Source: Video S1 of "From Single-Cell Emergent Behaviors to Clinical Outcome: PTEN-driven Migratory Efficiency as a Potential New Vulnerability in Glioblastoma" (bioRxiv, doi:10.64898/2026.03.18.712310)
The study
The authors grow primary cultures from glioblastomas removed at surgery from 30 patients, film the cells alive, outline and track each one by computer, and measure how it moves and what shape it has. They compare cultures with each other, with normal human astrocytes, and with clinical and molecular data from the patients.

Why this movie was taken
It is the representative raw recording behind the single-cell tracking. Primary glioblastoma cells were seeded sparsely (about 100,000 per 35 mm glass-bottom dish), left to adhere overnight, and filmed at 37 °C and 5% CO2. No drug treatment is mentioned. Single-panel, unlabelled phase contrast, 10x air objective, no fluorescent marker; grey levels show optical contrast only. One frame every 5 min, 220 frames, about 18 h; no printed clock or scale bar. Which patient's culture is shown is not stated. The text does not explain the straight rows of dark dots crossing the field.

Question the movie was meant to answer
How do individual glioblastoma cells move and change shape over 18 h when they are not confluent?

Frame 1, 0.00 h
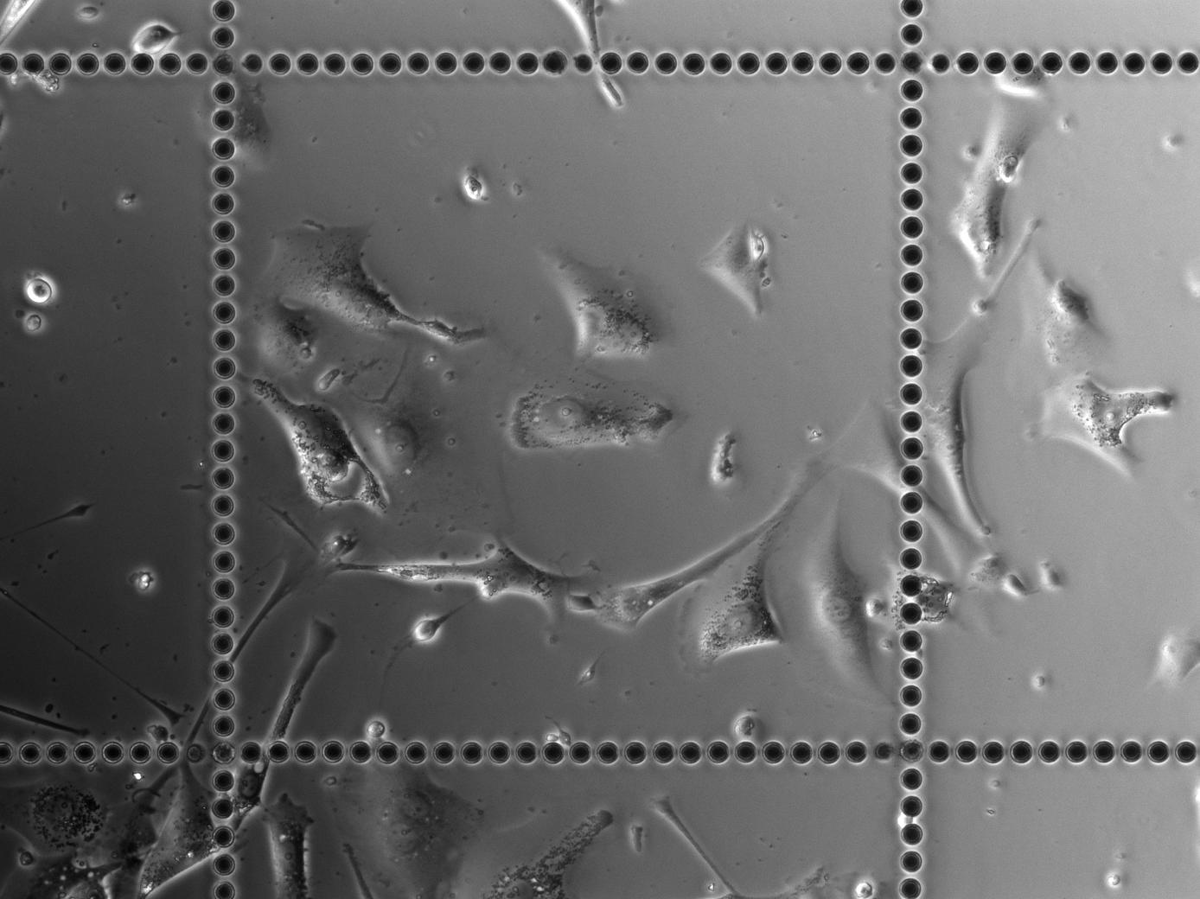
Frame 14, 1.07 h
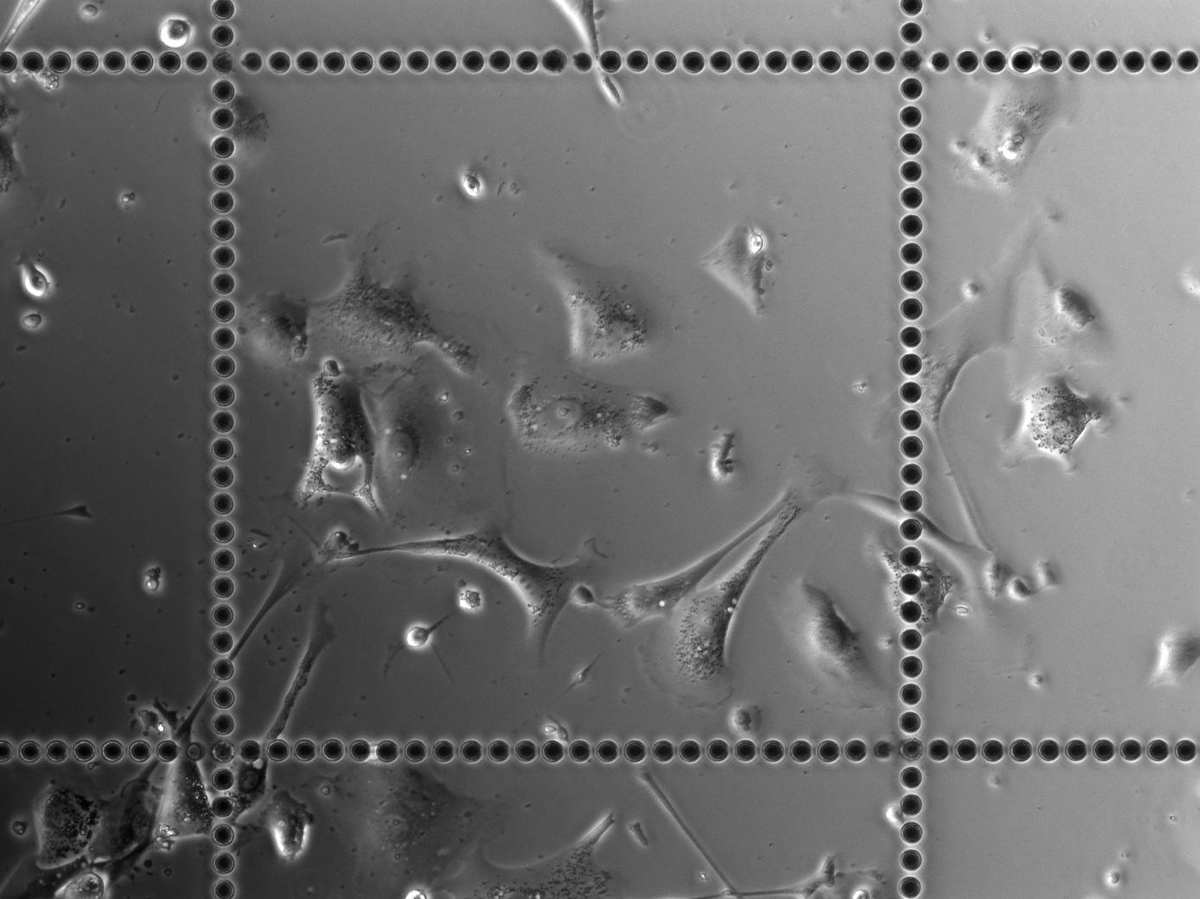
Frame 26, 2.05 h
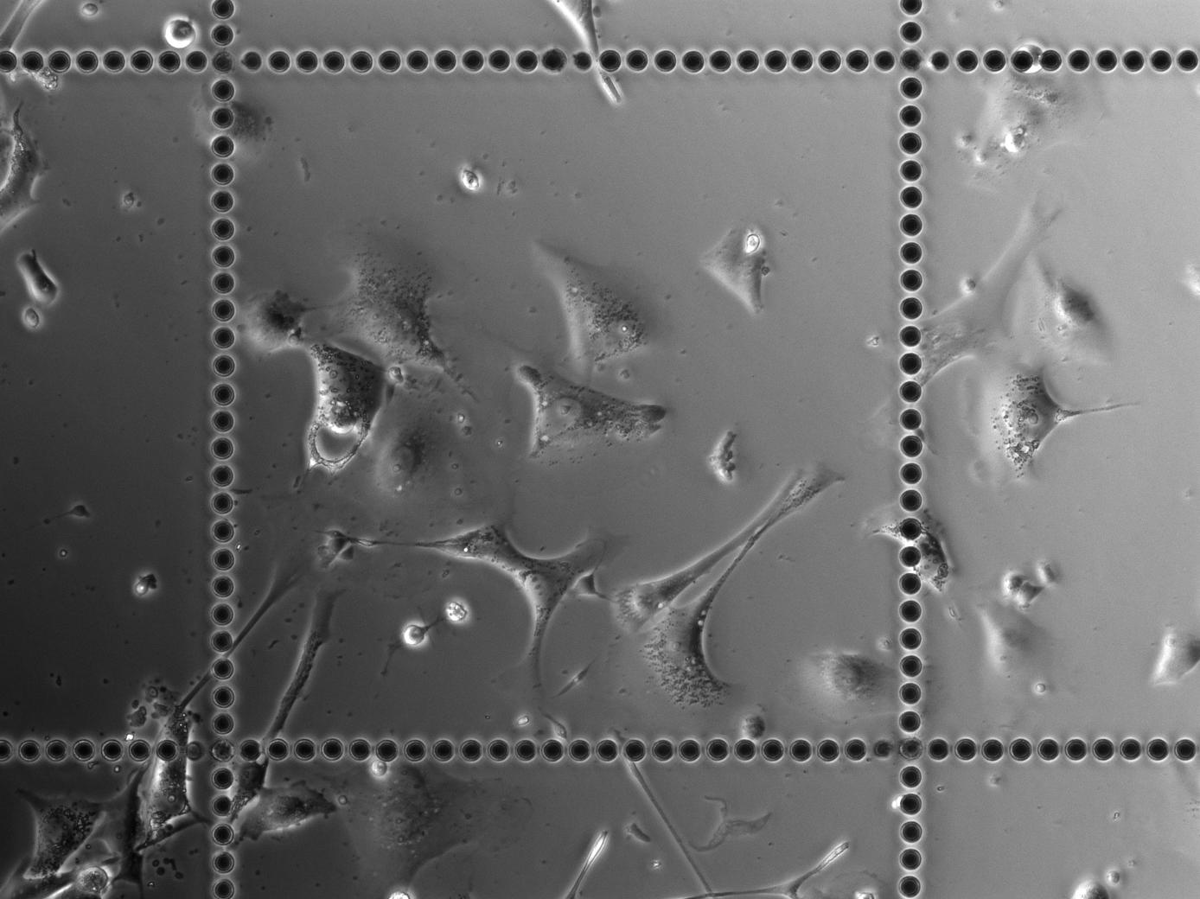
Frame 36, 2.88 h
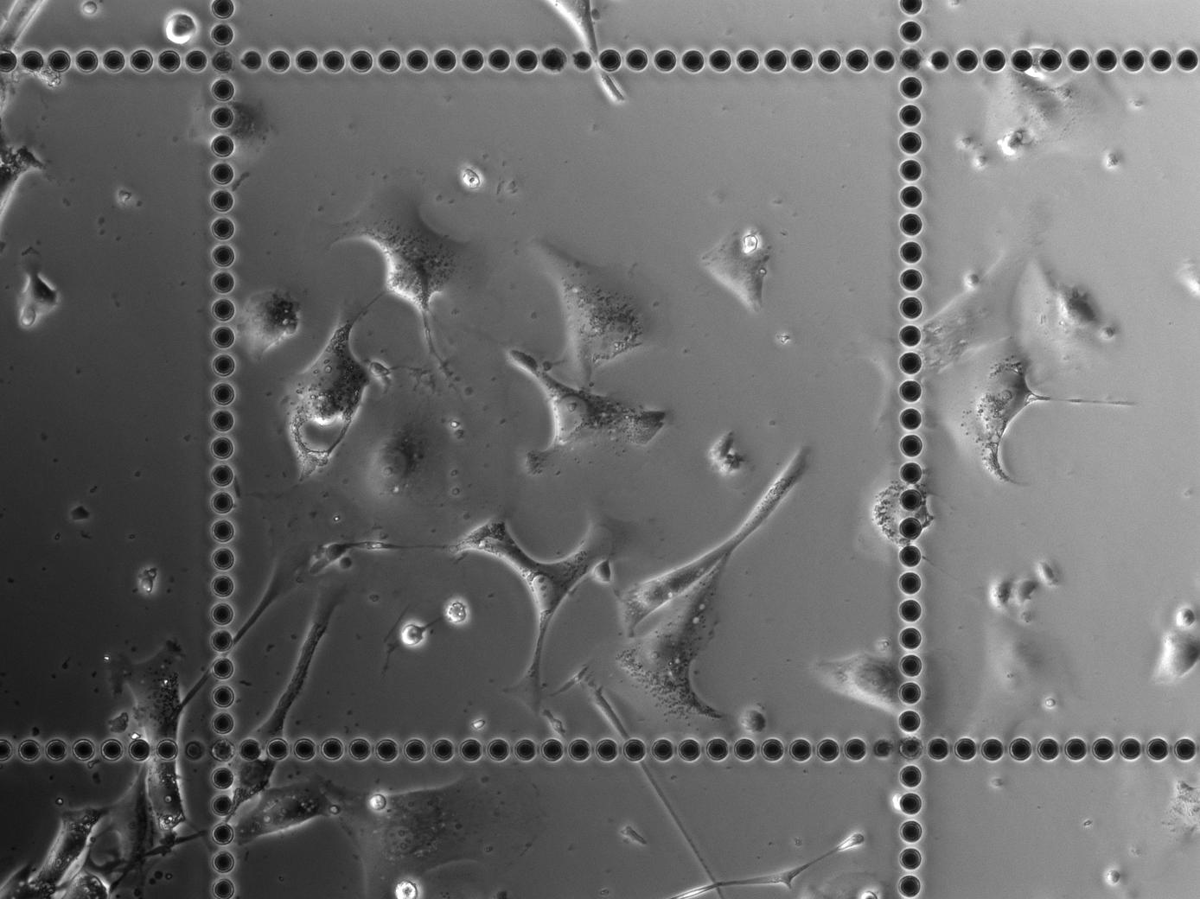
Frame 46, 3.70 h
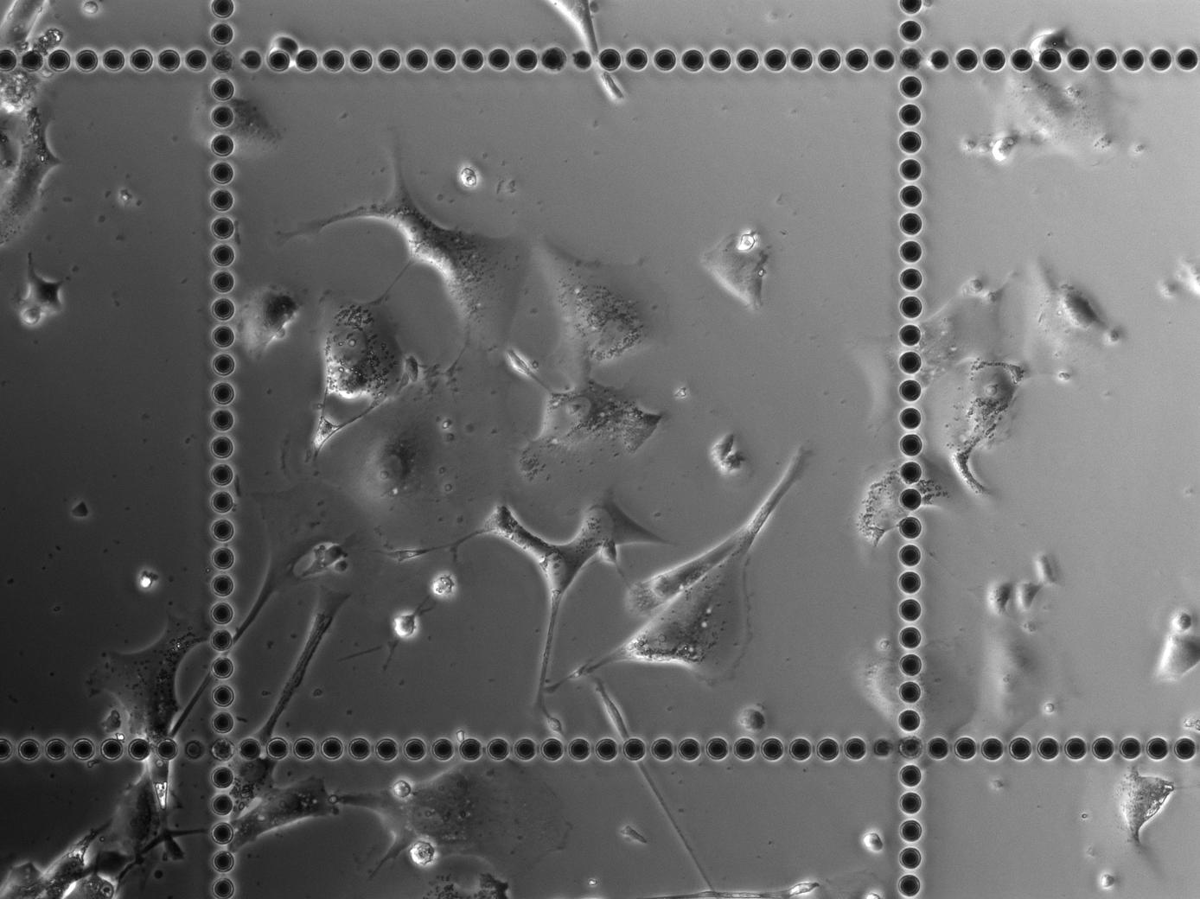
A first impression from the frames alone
A ring-shaped cell keeps one open-looking gap for 18 h while it migrates and changes shape. The frames show one enclosed, phase-bright-rimmed space travelling with the cell from the upper left to near the lower grid row. It survives narrowing, spreading and repeated arm loss. From about 1.5 to 4 h the gap lies between two legs joined at the far end by a thin strand, and its interior resembles bare glass. This favours a true hole or fused arms over a fluid vacuole (inference). A dark knob also bulges into the gap for much of 6.2 to 11 h, so the cell may protrude into its own hole without sealing it. Transcellular tunnels are generally transient in endothelial cells (established knowledge). A migrating ring-shaped cell with an 18 h hole would be unusual.

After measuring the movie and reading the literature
One brain-tumour cell carries one clear gap
One crawling glioblastoma cell (1 cell, 1 movie) keeps a single clear, window-like space in its body for all 18 hours of filming, but unlabelled images cannot tell whether this is a hole right through the cell or a large fluid-filled bubble.

The test that would decide what this gap is, a membrane dye with an extracellular tracer, cannot be run on an unlabelled movie, and everything here rests on one cell in one recording. That cell has a clear, bright-rimmed space inside its outline in the first frame and still has it in the last. I followed the space in sampled stills and fitted a contour in all 220 frames. Successive contours always overlap by at least 69%, so it is one lasting object, not a series of openings. It travels 266 px with the cell on a nearly still grid. Its area stays within a twofold range, CV 13%, although some contours take in the bounding strand, while its shape runs from crescent to triangle to near-square. The observation is confirmed; the knob pressing into the space is present for longer than first stated.

Whether it is a hole remains open. For a hole, the interior is nearly as smooth and bright as bare glass, and the far wall is at times a straight or inward-arched strand, which a pressurised vacuole should push outwards. Against a bare hole, small dark dots like cytoplasmic granules appear inside its margin. On bare glass 57 of 85 dots stayed within 3 px; in the surrounding cytoplasm 2 of 59 did; in the gap 0 of 3 did, and these moved in the cell's direction at about half the distance, as cytoplasmic dots do. A looser detection gave 0 of 8, about half of them where the contour includes the strand. Only 1 of the 3 followed the gap more closely than it followed the glass. So thin moving cytoplasm at the margin is likely, but three tracks cannot show that the centre is covered: a vacuole (about 50%) or a hole with a thin inner lamella (within the 42% for a hole) would both fit.

The second movie is the same footage, so there is no independent repeat. The passages and figures opened do not mention the gap, and the tracker usually paints over it. The nearest paper opened describes drug-induced clear vacuoles in glioblastoma cells, many per cell and lethal; endothelial tunnels are transient and reseal. What is left as new is a single space kept for 18 h by one migrating, untreated cell. Its formation, its cause and its frequency were not observed.

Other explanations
1) Through-hole from fused or self-contacting arms, possibly with a thin lamella reaching in from the rim, about 42%. For: near-glass interior, halo like that at outer edges, legs joined by a thin strand, concave and angular outline. Against: moving dots inside the margin, although an inward lamella would carry them and leave the centre open. Formation precedes frame 1.
2) Two cells in contact enclosing a space, about 6%. For: the knob could be a second body, gaps between neighbours occur, and Cellpose leaves the cell unfilled or partly filled in several frames. Against: no seam seen, one nucleus-like body with a bright nucleolus-like spot.
3) Optical or decoding artefact, about 1%. Against: it travels 266 px with the cell over a stable grid.
4) Methuosis or another dying vacuolated state, about 1%. Against: one space, not many, and the cell still migrates at 18 h; published methuosis has many vacuoles and loss of viability over days. A cell with clustered bright vesicles is seen elsewhere at frame 220, so vacuolated cells may be present; not measured.

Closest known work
Nearest: PMC3118192 (opened): phase-lucent macropinosome-derived vacuoles in U251 glioblastoma cells by phase contrast. Same: tumour type, optics, clear spaces. Differs: drug-induced, numerous vacuoles that fuse, lethal.
PMC4329815 (opened): review of methuosis; massive clear vacuoles, death over days. Differs: many vacuoles, Ras or drug driven.
PMC5490010 (opened): endothelial transcellular tunnels, transient, maximum radius about 10 µm, resealing by membrane extensions, actomyosin cable at the edge. Same: possible hole through one cell. Differs: toxin-induced, endothelial, closes.
PMC8185649 (opened): WAVE complex at saddle-curved edges of closing transcellular holes. Differs as above.
PMC5329680 (abstract only): ependymoma cells with one large vacuole displacing the nucleus; fixed histology.
Searches for persistent ring-shaped cells or self-fused arms found no match.
What is left as new: only that one untreated primary cell carried one such space for 18 h while migrating.

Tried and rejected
First contour tracker merged knob and outer strand; second lost the gap; threshold segmentation failed; a check kept after overlay check. Loose dot detection linked halo noise, discarded. Drift estimates of checks (crashed), 32 and 36 used wrong grid rows; the drift of a check showed spurious jumps (22 px in y) and its dot plot is not used. A check used the correct row (y=749) but its glass control was poor (43% within 3 px); a matched detector run printed nothing and was repeated as a check, where the glass control worked (57 of 85). The stricter detector cut usable gap tracks from 8 to 3. First impression that the dots were fixed debris in an open hole was not borne out. A pressurised spherical vacuole is rejected on shape.

